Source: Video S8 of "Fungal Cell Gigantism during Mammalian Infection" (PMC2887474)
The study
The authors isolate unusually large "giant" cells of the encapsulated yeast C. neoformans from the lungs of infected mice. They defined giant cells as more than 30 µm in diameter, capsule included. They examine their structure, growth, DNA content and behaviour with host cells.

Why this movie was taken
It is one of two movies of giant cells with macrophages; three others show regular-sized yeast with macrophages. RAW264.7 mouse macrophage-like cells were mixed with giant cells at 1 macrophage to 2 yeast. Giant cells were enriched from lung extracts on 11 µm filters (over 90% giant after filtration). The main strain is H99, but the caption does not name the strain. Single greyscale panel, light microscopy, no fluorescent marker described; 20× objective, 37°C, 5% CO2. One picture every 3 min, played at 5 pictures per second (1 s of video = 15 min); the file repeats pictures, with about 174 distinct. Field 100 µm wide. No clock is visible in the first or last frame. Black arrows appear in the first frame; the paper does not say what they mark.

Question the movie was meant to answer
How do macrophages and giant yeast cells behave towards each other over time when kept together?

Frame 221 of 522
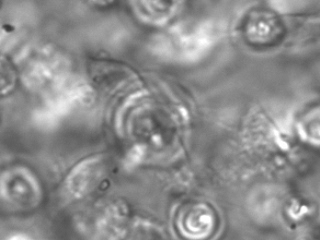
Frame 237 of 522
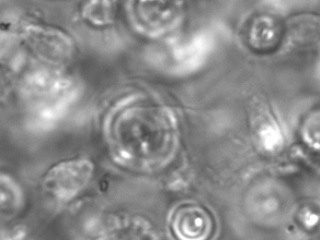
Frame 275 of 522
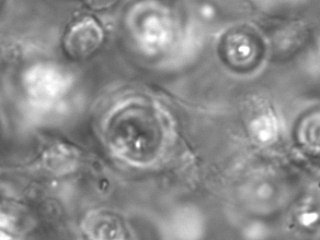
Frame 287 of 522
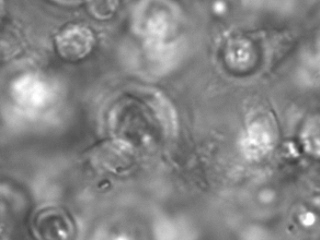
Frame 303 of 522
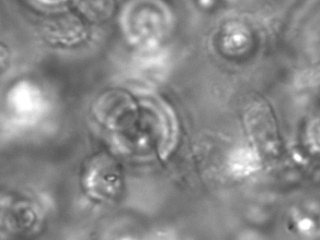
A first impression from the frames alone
One smaller yeast travels tens of micrometres in one direction, then stays put, while neighbours barely move. Seen on the sheets: this yeast moves roughly 50 µm toward the field's left side between about frames 237 and 303. The fastest part is about frames 268-283, at roughly 1.5 µm/min. It then stays near the lower-left corner for most of the remaining movie. The giant yeast ends near its starting position over the same interval, and a defocused yeast at the lower right hardly moves. My notes called this drift of a loose yeast, but uniform flow does not fit the stationary neighbours. Inference: a macrophage crawling under or around the yeast may have carried it. Granular macrophage-like material lies beside its path near frames 237-275, and the speed is plausible for a crawling macrophage. Macrophages might then be unable to move the giant far, yet able to transport a smaller yeast without obvious uptake. Caveats: the yeast blurs near frame 275, so its identity across that gap is inferred, and local flow or a different height above the substrate could contribute.

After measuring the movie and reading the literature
Macrophage may tow a yeast it cannot swallow
One small yeast travels about 50 µm across the dish behind a crawling macrophage that seems to be joined to its edge, while specks on the dish stay still; in a second movie one giant yeast and one neighbour travel as far together, which suggests, without proving, that macrophages can haul yeasts they do not engulf.

In this movie macrophages crawl among giant and smaller Cryptococcus yeasts. The first reader saw one smaller yeast cross the field and guessed that a macrophage carried it. No yeast-only liquid control, membrane label or depth exists, so the cause cannot be settled here.

The journey, of one yeast, is real. Ring fitting puts it at x = 192 px at frame 236 and 33 px at frame 314, about 50 µm in 78 min. Between frames 260 and 284 it covers 34 µm, about 1.4 µm/min. It blurs and is clipped by the lower edge on the way, but has the same size and pattern afterwards. Specks, a bead and a defocused yeast hardly move during the fast phase, so the stage did not shift. But the neighbours are not all still: the top-right yeast moves about 7 µm, the giant rocks and returns, and several yeasts share a slower leftward shift before frame 236.

The likely cause lies beside the yeast. A process touches its left rim by about frames 203-218, and a granular cell then lies to its left. From 236 to 260 yeast and granules move left together, 15-17.5 µm apart, in one track. A thin filament then extends leftward, the granular material moves off and the yeast follows. This looks like towing from in front. Against it, other tracks of the granular cell disagreed and all failed after frame 260, so the fastest part rests on looking. Flow at another height remains possible.

S9 gives one joint event. A giant-looking yeast moves from x = 215 to 81 px, about 51 µm by the scale bar over about 66 min if pictures are 3 min apart, and a second walled yeast about 54 µm, with a cell visible between them for part of the way. Tracking matches were weak at one step (0.28 and 0.53), and I did not measure the capsule, so the 30 µm definition is unchecked. Three other yeasts shift up to about 8 µm net. This speaks against the finding's idea that giants cannot be moved far.

The paper reports adhesion without phagocytosis and says macrophages 'could not cope'; I found no mention of transport. Dictyostelium cells are known to drag 20-40 µm particles, so this is a new case of a known kind at most. A yeast-only liquid control, membrane label and z-imaging would settle it; an actin inhibitor should stop the movement if macrophages drive it.

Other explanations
1. Local liquid flow or convection carrying a loose yeast, about 0.2. For: shared leftward shift at about frames 200-236; the top-right yeast also moves 7 µm during 260-281; no yeast-only control. Against: in the fast phase the giant, defocused yeast and bead have near-zero net movement. A loose yeast at another height could feel a different flow.
2. Carried from beneath, or pushed, by a macrophage, about 0.15 (inside the 0.7). For: focus changes at 263-281 show a height change. Against: visible granular material is ahead, not behind.
3. Two different yeasts joined across the blur, about 0.08. For: 8.8 µm step at 278-281 with abrupt refocus. Against: same radius and pattern, nothing left behind.
4. Stage drift or splice, below 0.02. Against: fixed specks, regular picture timing.
5. Yeast already inside a macrophage, about 0.07 (it would still be macrophage-driven, but not towing). Against: no cell outline seen around it; not excludable without z.

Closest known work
PMC6364505 (opened, passages), the nearest: Dictyostelium cells pick up and drag inert particles, 20 µm beads at about 4 µm/min and an agar particle of about 40 µm; 24 of 44 cell-bead encounters led to carriage; beads without cell contact stay still. Same: adherent crawling cells drag attached objects larger than themselves. Differs: cell type, inert cargo. It notes that leukocytes share amoeboid movement. Left as new: possibly the macrophage-Cryptococcus pairing only.
PMC6746390 (opened, passages): tethered contact while conidia pass from neutrophil to macrophage; phagocyte-to-phagocyte transfer.
PMC1976318 (opened; search returned one passage): Cryptococcus transfer between macrophages; intracellular yeasts.
PMC3305454 (opened, passages): Candida attached to macrophages with delayed engulfment; no towing in the passages returned.
PMC3791455 (abstract only): macrophage filopodia hold and lift E. coli; small cargo, then engulfed.
PMC2887476 (abstract only): enlarged cryptococci are phagocytosed less; the part of the abstract shown does not mention transport.

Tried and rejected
Stage drift and splicing: rejected from static specks and regular timing. Template tracking of the granular cell through 281: failed; starts disagreed and stuck near x = 90-105. Wide-search tracking of the top-right yeast slipped; replaced by direct matching. Long-range tracking of the giant slid off the visible cell, not used. Texture kymograph: could not separate macrophage from yeast after 260. S1 as no-macrophage control: rejected, agar. Corrected from my first draft: three other yeasts in S9 move up to about 8 µm net, not 10 px or less; and S9 speaks against, rather than refutes, the claim about giants.

